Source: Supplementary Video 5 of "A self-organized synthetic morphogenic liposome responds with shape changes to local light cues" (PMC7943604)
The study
The authors build cell-free, cell-sized lipid vesicles (GUVs) containing microtubule asters (pig brain tubulin, centrosomes purified from human KE-37 cells) and a light-switchable signalling system. 488 nm light makes membrane-bound C2-iLID bind the kinase SspB-AuroraB; the kinase phosphorylates stathmin, a tubulin-sequestering protein, and a phosphatase (PPλ) reverses this.

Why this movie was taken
To compare the full system (left) with a control lacking stathmin (right) under global 488 nm irradiation. Both vesicles were osmotically deflated to make the membrane deformable and contain sparse asters. Confocal time-lapse. Alexa647-tubulin is shown in inverted green (darker = more signal; free tubulin gives a high background). Blue/cyan overlay is Alexa488-SspB-AuroraB translocation, corrected for luminal signal. Each panel has its own clock: both start at -100 s; the last frame reads 240 s (left) and 390 s (right). Irradiation starts at 0 s. Scale bars are 10 µm in the matching figure; the video's bar length is not stated.

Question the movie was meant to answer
What happens to vesicle shape, the aster and kinase distribution during global light stimulation, and does this depend on stathmin?

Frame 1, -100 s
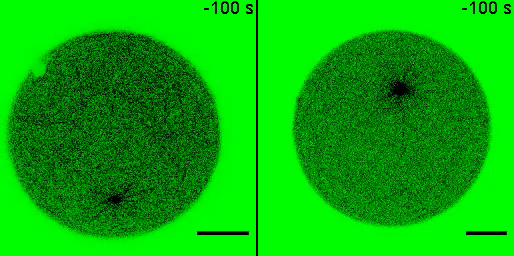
Each vesicle is a minimal cell: a lipid membrane enclosing tubulin and a centrosome that nucleates microtubules into an aster. Microtubules grow by drawing on free tubulin. In the full system, stathmin sequesters part of that pool and so limits growth. Light should recruit AuroraB to the membrane through iLID–SspB, concentrating the kinase where it can phosphorylate stathmin and release tubulin, while PPλ reverses the reaction. The experiment asks whether that release lets microtubules grow enough to push out a deflated, compliant membrane. The vesicle without stathmin tests whether light and kinase recruitment alone could do it.

Before irradiation, both asters are sparse. Both centrosomes sit off-centre: the full system's lies about 60% of the way from centre to membrane, roughly 8 µm from the nearest wall if the bar is 10 µm, with only a few short microtubules resolved. The control's lies about 40% of the way out, with a dense core, short rays and perhaps one longer, faint microtubule. Labelled tubulin fills both lumens, consistent with much of it being unpolymerised, although this signal cannot separate stathmin-bound from free dimers and could hide single microtubules. Both outlines are nearly round, so neither aster is visibly deforming its membrane; the small tubulin-poor notch in the full-system vesicle, far from its aster, is probably a lipid inclusion or small vesicle. No AuroraB enrichment is evident at either membrane, as expected in the dark.

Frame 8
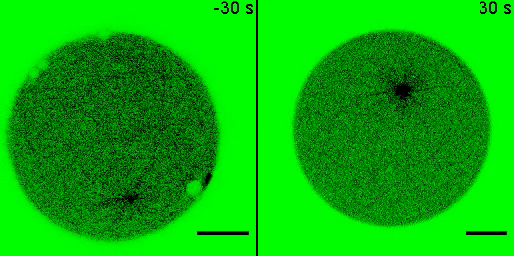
Both asters keep fluctuating at a sparse baseline, without sustained growth. Around each centrosome, short microtubules appear, fade and change direction from one time point to the next, and the control's faint long ray is replaced by different lateral ones. Dynamic instability probably contributes, but aster rotation and microtubules leaving the thin optical section would look similar. Both membranes stay nearly round, so these few microtubules are not visibly deforming them.

In the full system, a tubulin-rich patch appears at the membrane near the aster beside a round, tubulin-free inclusion. It is probably a tubulin aggregate and a small lipid vesicle drifting into focus; the original notch also fades and returns. Since this precedes irradiation, it cannot be a light response.

The control's clock jumps from -40 to 30 s, possibly a dropped minus sign. With no membrane-bound AuroraB evident, this frame alone cannot be taken as showing how the control responds to light.

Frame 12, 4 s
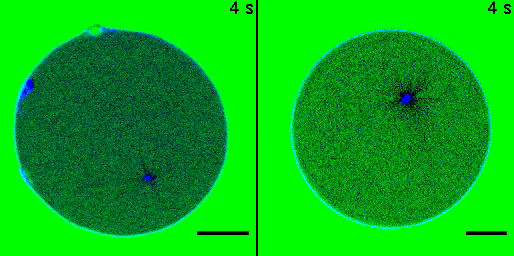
Light is now loading the kinase onto the membrane in both vesicles. AuroraB marks each outline at 0 s and, most clearly in the control, forms a stronger, more continuous rim by 4 s. Blue light exposes iLID's SspB-binding site, and a diffusing kinase can reach the wall of a cell-sized vesicle within seconds. Because the control also recruits it, this step does not need stathmin.

AuroraB also marks both centrosomes from 0 s, probably by binding there independently of iLID, and the wandering membrane aggregates in the full system. Neither site shows where the kinase is active.

Microtubules have not yet responded. In the full system a thin ray at least 6 µm long points toward the membrane at 0 s and has faded by 4 s. It is there in the first lit frame, so it cannot be growth on released tubulin and probably tilted through the section.

The full-system centrosome had edged less than 1 µm inward before light. It now lies about 1.5 µm closer to the vesicle centre than at -10 s, while the whole vesicle begins to drift sideways. The control's centrosome also steps inward by roughly 1 µm. Movement this early, in both vesicles, fits flow or jostling better than a stathmin response. Both vesicles remain nearly round; a slight elongation of the full system at 4 s is probably scanning distortion as it drifts.

The control's "30 s" was indeed -30 s. The earlier lack of AuroraB signal is weak evidence of unbound kinase, since the overlay starts with irradiation and imaging Alexa488 would itself activate iLID.

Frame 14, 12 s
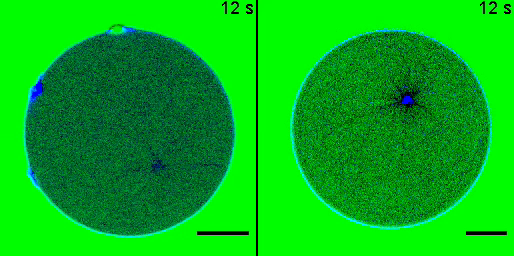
The full-system centrosome moves quickly inward while microtubules still show no clear growth. It now lies about 2 µm closer to the vesicle centre than at 4 s and about 3.5 µm closer than just before light, far faster than its drift of less than 1 µm over the 90 s before that. Pushing by light-released microtubules would move it this way. However, no denser or longer aster accompanies the shift, and the whole vesicle also drifts bodily by about 3 µm from 0 to 12 s, so internal flow is at least as likely.

A faint, straight microtubule or thin bundle now runs from the aster side almost to the nearest lateral membrane, its far end roughly 12 µm from the centrosome if the bar is 10 µm. Purified brain tubulin has been measured growing at well under 1 µm per minute (PMC6687165), so this filament probably swung into the optical section rather than growing there in seconds. The centrosome's AuroraB and tubulin signals fade together, which suggests defocus rather than kinase release.

The kinase rim strengthens a little further after 4 s and is steady by 8–12 s, most clearly in the control, so recruitment is probably close to its plateau, although the overlay cannot give the bound amount.

The control aster keeps its dense core and short, flickering rays, and its centrosome stays where it was at 4 s. Both vesicles remain nearly round; the full-system vesicle carries its aggregates along as it drifts, without visible deformation by microtubules.

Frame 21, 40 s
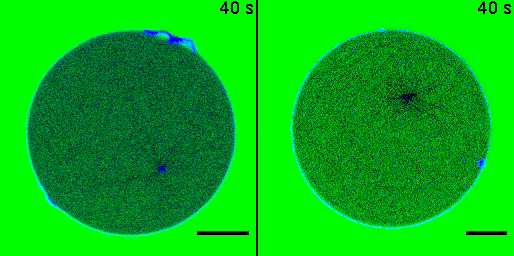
The full system shows several microtubules at once, but no extension beyond what it had without a light response. From about 24 to 36 s, its aster bears a few rays several micrometres long, including one toward the lateral membrane, and by 40 s they are faint again. Rays just as long and distinct were present at -20 s and in the first lit frame, so early tubulin release from phosphorylated stathmin is not needed to explain these; dynamic instability and rays tilting through the optical section would do. The stathmin-free aster also shows longer rays at 36–40 s, so ray length does not separate the two.

The long filament of 12 s was gone by 16 s, too fast for typical depolymerisation, which supports it having swung through focus. AuroraB returned to that centrosome at the same time, as expected for defocus. Its fast inward move has stopped, and it drifts slightly outward again. The control centrosome now loses its kinase signal, probably for the same reason of focus.

AuroraB remains on both membranes. Both vesicles stay nearly round; the full system's local irregularities travel with its membrane aggregates, away from the aster, so microtubules are probably not causing them.

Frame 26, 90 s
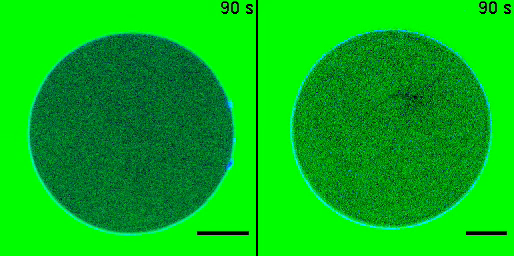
Both asters leave the optical section for most of this interval, so neither response can be judged. At 50 s the full system's centrosome still holds AuroraB and a few short microtubules, one reaching a few micrometres sideways. By 60 s kinase and tubulin signals have both vanished, and they stay absent to 90 s. Disassembly need not remove the centrosome or its bound kinase, so the aster has more likely moved out of focus. The membrane aggregates disappear and others enter over the same period, suggesting that the vesicle rotated or the focal plane shifted. Any stathmin-dependent growth could therefore be continuing unseen.

The stathmin-free centrosome has also gone out of plane: its AuroraB signal stays missing from 40 to 90 s and its dense core fades to a faint patch of rays, with no sign of expansion in what remains visible.

AuroraB still lines both membranes, so recruitment is sustained under light. Both outlines remain nearly round; at least in this plane, no microtubules are pushing out a protrusion 90 s into irradiation.

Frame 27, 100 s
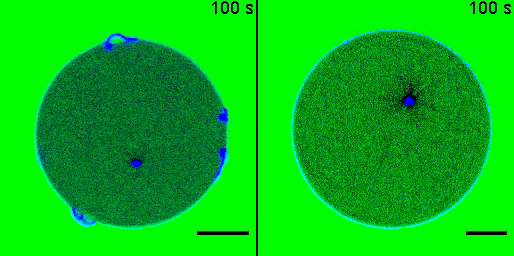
The full system's aster is back in the optical section and is still sparse 100 s into irradiation. Its centrosome again carries AuroraB but shows only stubs a micrometre or two long, so the disappearance was defocus rather than disassembly, and there is no sign here of substantial growth while it was hidden. Longer microtubules above or below this plane remain possible. Released tubulin may not yet be enough to sustain elongation.

The full-system vesicle's cross-section also becomes slightly smaller as several AuroraB-rich membrane aggregates appear, which fits a different slice through the vesicle better than shrinkage within 10 s. Two bulges at the membrane enclose tubulin-poor spaces and no microtubules reach them, so they are probably attached lipid vesicles rather than aster-driven protrusions.

The stathmin-free centrosome regains its AuroraB signal and a denser halo of rays, probably also by refocusing, while its membrane stays round. Recruitment persists in both, but no stathmin-dependent shape change is visible yet.

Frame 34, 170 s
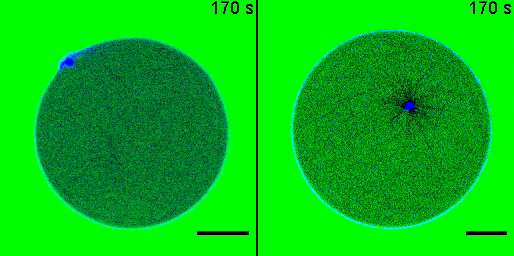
The full system still shows no aster-driven shape change at 170 s, but its aster again becomes hard to judge. Its centrosome keeps AuroraB and only short stubs through 120 s. By 140 s that signal is gone, and faint, blurred filaments a few micrometres long lie near the same place, persisting weakly to 170 s. These are probably microtubules of an aster whose centre sits just outside the optical section. They could be longer than the earlier stubs, as tubulin release predicts, but a different slice through an unchanged aster would look similar.

The membrane aggregates shift, appear and vanish while the centrosome stays put from 100 to 120 s, so they probably slide with the fluid membrane, which weakens my earlier suggestion that the whole vesicle rotated. No resolved microtubule reaches their bulges.

The stathmin-free aster shows more and somewhat longer rays from 150 s. Without stathmin, this cannot reflect light-triggered release, and better focus or dynamic instability could explain it. Its membrane stays round, with AuroraB still bound.

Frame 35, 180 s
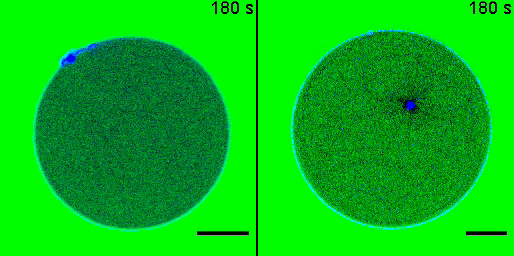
The stathmin-free aster loses the longer rays it had at 170 s, so its extension was not sustained growth. Only the dense core and a short, diffuse halo remain around a centrosome that still carries AuroraB. Microtubules can shorten by several micrometres in 10 s after catastrophe, but so many independent microtubules are unlikely to shrink together. With the centrosome still sharp, the aster more likely rotated and tilted its rays out of the thin section. Ray length in a single plane is therefore a poor measure of growth in either vesicle.

The full system shows no centrosome, and the faint filaments seen at 170 s are now barely distinguishable from the tubulin background, so its aster is probably still out of plane. Its AuroraB-rich aggregate stays on the membrane, beside a locally flattened stretch that no resolved microtubule reaches. Both membranes keep their kinase and stay nearly round: three minutes of light has produced no visible aster-driven deformation in this plane.

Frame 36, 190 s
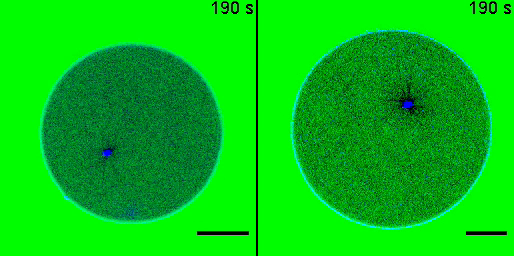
The full system's aster is back in view and still sparse after 190 s of light. Its centrosome carries AuroraB and bears stubs a micrometre or two long, with perhaps one faint longer ray toward the nearest stretch of membrane. That gives little support to the elongation I considered at 170 s, although longer rays outside this plane remain possible.

The vesicle's cross-section narrows by roughly 7%, its rim blurs and the membrane aggregate disappears as the centrosome returns, much as at 100 s. A slice several micrometres off the equator would explain all of this, so the aster probably lies nearer a pole, where growth or membrane pushing could be missed. The outline in this slice remains round.

The stathmin-free aster regains rays several micrometres long within 10 s, much faster than purified tubulin typically polymerises, so they probably tilted back into the section. Its membrane stays round, and both membranes keep AuroraB, so sustained recruitment has not visibly deformed either vesicle.

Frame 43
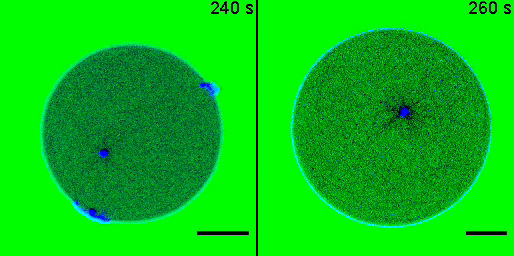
The full system reaches the end of its recording at 240 s without a visible aster-driven shape change, and its panel then holds that final image. Its centrosome stays in focus from 200 s with AuroraB and mostly micrometre-long stubs; one faint ray of several micrometres at 230 s is gone by 240 s. Kinase recruitment is therefore sustained, but tubulin release sufficient for strong growth is not evident in this plane. Why is unclear: PPλ may outpace AuroraB, little tubulin may have been freed, or longer microtubules may lie outside the section. The local bulges, one around a tubulin-free compartment at 220 s, move with AuroraB-rich aggregates and are probably attached lipid.

Because aggregates return while the cross-section stays narrow, their disappearance at 190 s was weaker evidence for an off-equator slice than I suggested.

The stathmin-free aster keeps fluctuating, with longer lateral rays at 210–220 s and shorter ones by 250 s. Its centrosome drifts about 2 µm toward the vesicle centre. Passive diffusion or flow could do this, since few resolved rays reach the membrane, which stays round and kinase-coated.

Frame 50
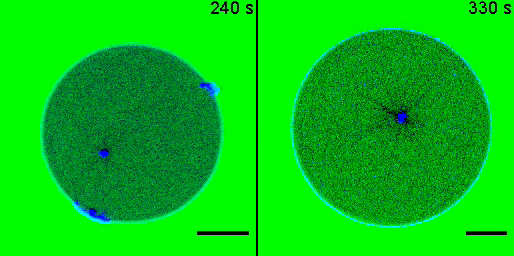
The stathmin-free aster keeps reorganising without expanding, and now briefly shows one of its longest microtubules. A thin, straight ray is faint at 300 s and clearest at 320 s, when it runs about 15 µm toward the lateral membrane (taking the bar as 10 µm) but seems to stop several micrometres short. By 330 s it is gone. Losing that length in 10 s is faster than purified microtubules typically shorten, so it probably tilted out of the section. A shorter, thicker ray or bundle on the opposite side becomes prominent at 320–330 s. Occasional long microtubules therefore form without stathmin, so ray length alone cannot show that light released tubulin.

The centrosome drifts another 1–1.5 µm toward the vesicle centre. Weak pushing by microtubules that reach the wall out of plane could help centre it, but diffusion or flow remains equally possible. The membrane stays round with AuroraB bound, so sustained recruitment still causes no visible deformation. The full system's held image adds nothing new.

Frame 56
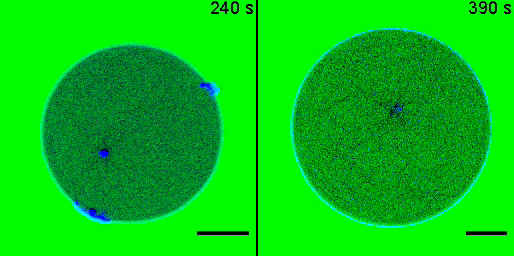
The stathmin-free aster ends its recording as sparse as it began, with no deformation of its membrane. Its rays stay a few micrometres long to 370 s, and the prominent one swaps sides at 340 s and is back by 350 s, which fits rotation through the section better than repeated growth and collapse.

From 380 s, the centrosome's AuroraB and tubulin signals weaken together, leaving faint stubs by 390 s. The kinase rim barely changes, so general bleaching or kinase release is unlikely; the aster has probably moved out of focus, although some disassembly cannot be excluded.

The centrosome also shifts 1–2 µm back from the vesicle centre, part of it while defocusing, but still ends about 5 µm from it, against 10 µm before light. This aster has therefore become more central over the recording without stathmin. In computer models of small cells, dynamic microtubules pushing on the boundary can centre a centrosome by themselves (PMC7348834); here pushing, diffusion and flow all remain possible.

Light therefore recruits AuroraB without stathmin, and that alone does not visibly reshape this vesicle. The full system, still its held 240 s image, showed no clear aster growth or deformation either, so these single planes do not demonstrate a stathmin-dependent shape change.

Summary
These vesicles couple a light-switched membrane kinase to microtubule asters. AuroraB recruited to the membrane should phosphorylate stathmin and release tubulin for growth, while PPλ reverses this. Before light, both asters are sparse and fluctuating, inside nearly round membranes. AuroraB outlines both membranes from 0 s, levels off by about 8–12 s and is still there at the end of each recording (240 s full system, 390 s control), so recruitment needs no stathmin.

The expected growth does not visibly follow. The full system's rays at 24–36 s are no longer than those at -20 and 0 s; its aster goes out of focus at 60–90 s and around 140–180 s, and otherwise bears mostly short stubs after 100 s. Its centrosome moves about 3.5 µm toward the vesicle centre between -10 and 12 s, as the whole vesicle drifts. Its cross-section narrows by about 14% in diameter between 12 and 240 s but stays round apart from aggregate-associated bulges. The stathmin-free aster keeps flickering, with a ray of roughly 15 µm at 320 s if the bar is 10 µm. It leaves focus at 40–90 s and fades again at 380–390 s. Its centrosome goes from about 10 to 4–5 µm from the vesicle centre, and its membrane never visibly deforms.

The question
The movie answers this partly. Kinase distribution is clear: from 0–4 s AuroraB marks both membranes and both centrosomes, and membrane recruitment does not depend on stathmin. The control's shape is also clear in this plane: it stays round with a constant cross-section from -100 to 390 s, with no sustained aster expansion.

For the full system, the 100, 190 and 240 s frames show no aster-driven protrusion and no sustained growth. A response would be recognisable: in the study's other deflated full-system vesicle with a stronger aster (Supplementary Video 4), the outline goes from nearly round to about 1.3 times longer than wide under light. Here the narrowing could be a shape change along the optical axis or a different slice. Centrosome movement is no cleaner a readout, because the control's centrosome also becomes more central. Stathmin dependence of shape or growth is therefore not demonstrated, or excluded, by one vesicle per condition in single planes.

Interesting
1. AuroraB concentrates at both centrosomes from the first lit frame, whenever they are in focus. Native binding partners may capture it, creating a second kinase site that could modify stathmin or microtubules locally. Localisation is fairly certain, activity unknown. Test with kinase-dead AuroraB, SspB-fluorophore alone and a phosphorylation sensor.

2. Only the full system's cross-section narrows, slightly up to 90 s and then in two steps of about 6–7% at 100 and 190 s, each in the frame where its centrosome returns to focus. A changed slice is likeliest: the rigid full-system vesicle of Supplementary Video 3 changes its cross-section as much, in both directions, while staying round. If the vesicle is a sphere, the last slice lies roughly 10 µm off the equator, and the centrosome ends no closer to the true centre than it began. Elongation out of plane or volume loss could still contribute. Confidence in the narrowing is high, in its cause moderate. Fast z-stacks measuring volume and area, with a dark control, would decide.

3. AuroraB-rich aggregates wander on the full system's membrane, often beside tubulin-poor compartments; a tubulin-rich patch was there before light. They may be attached lipid carrying iLID, or protein condensates, and could divert kinase. Their presence is certain, their link to stathmin speculative. Test with a lipid dye, photobleaching recovery and many vesicles with and without stathmin.

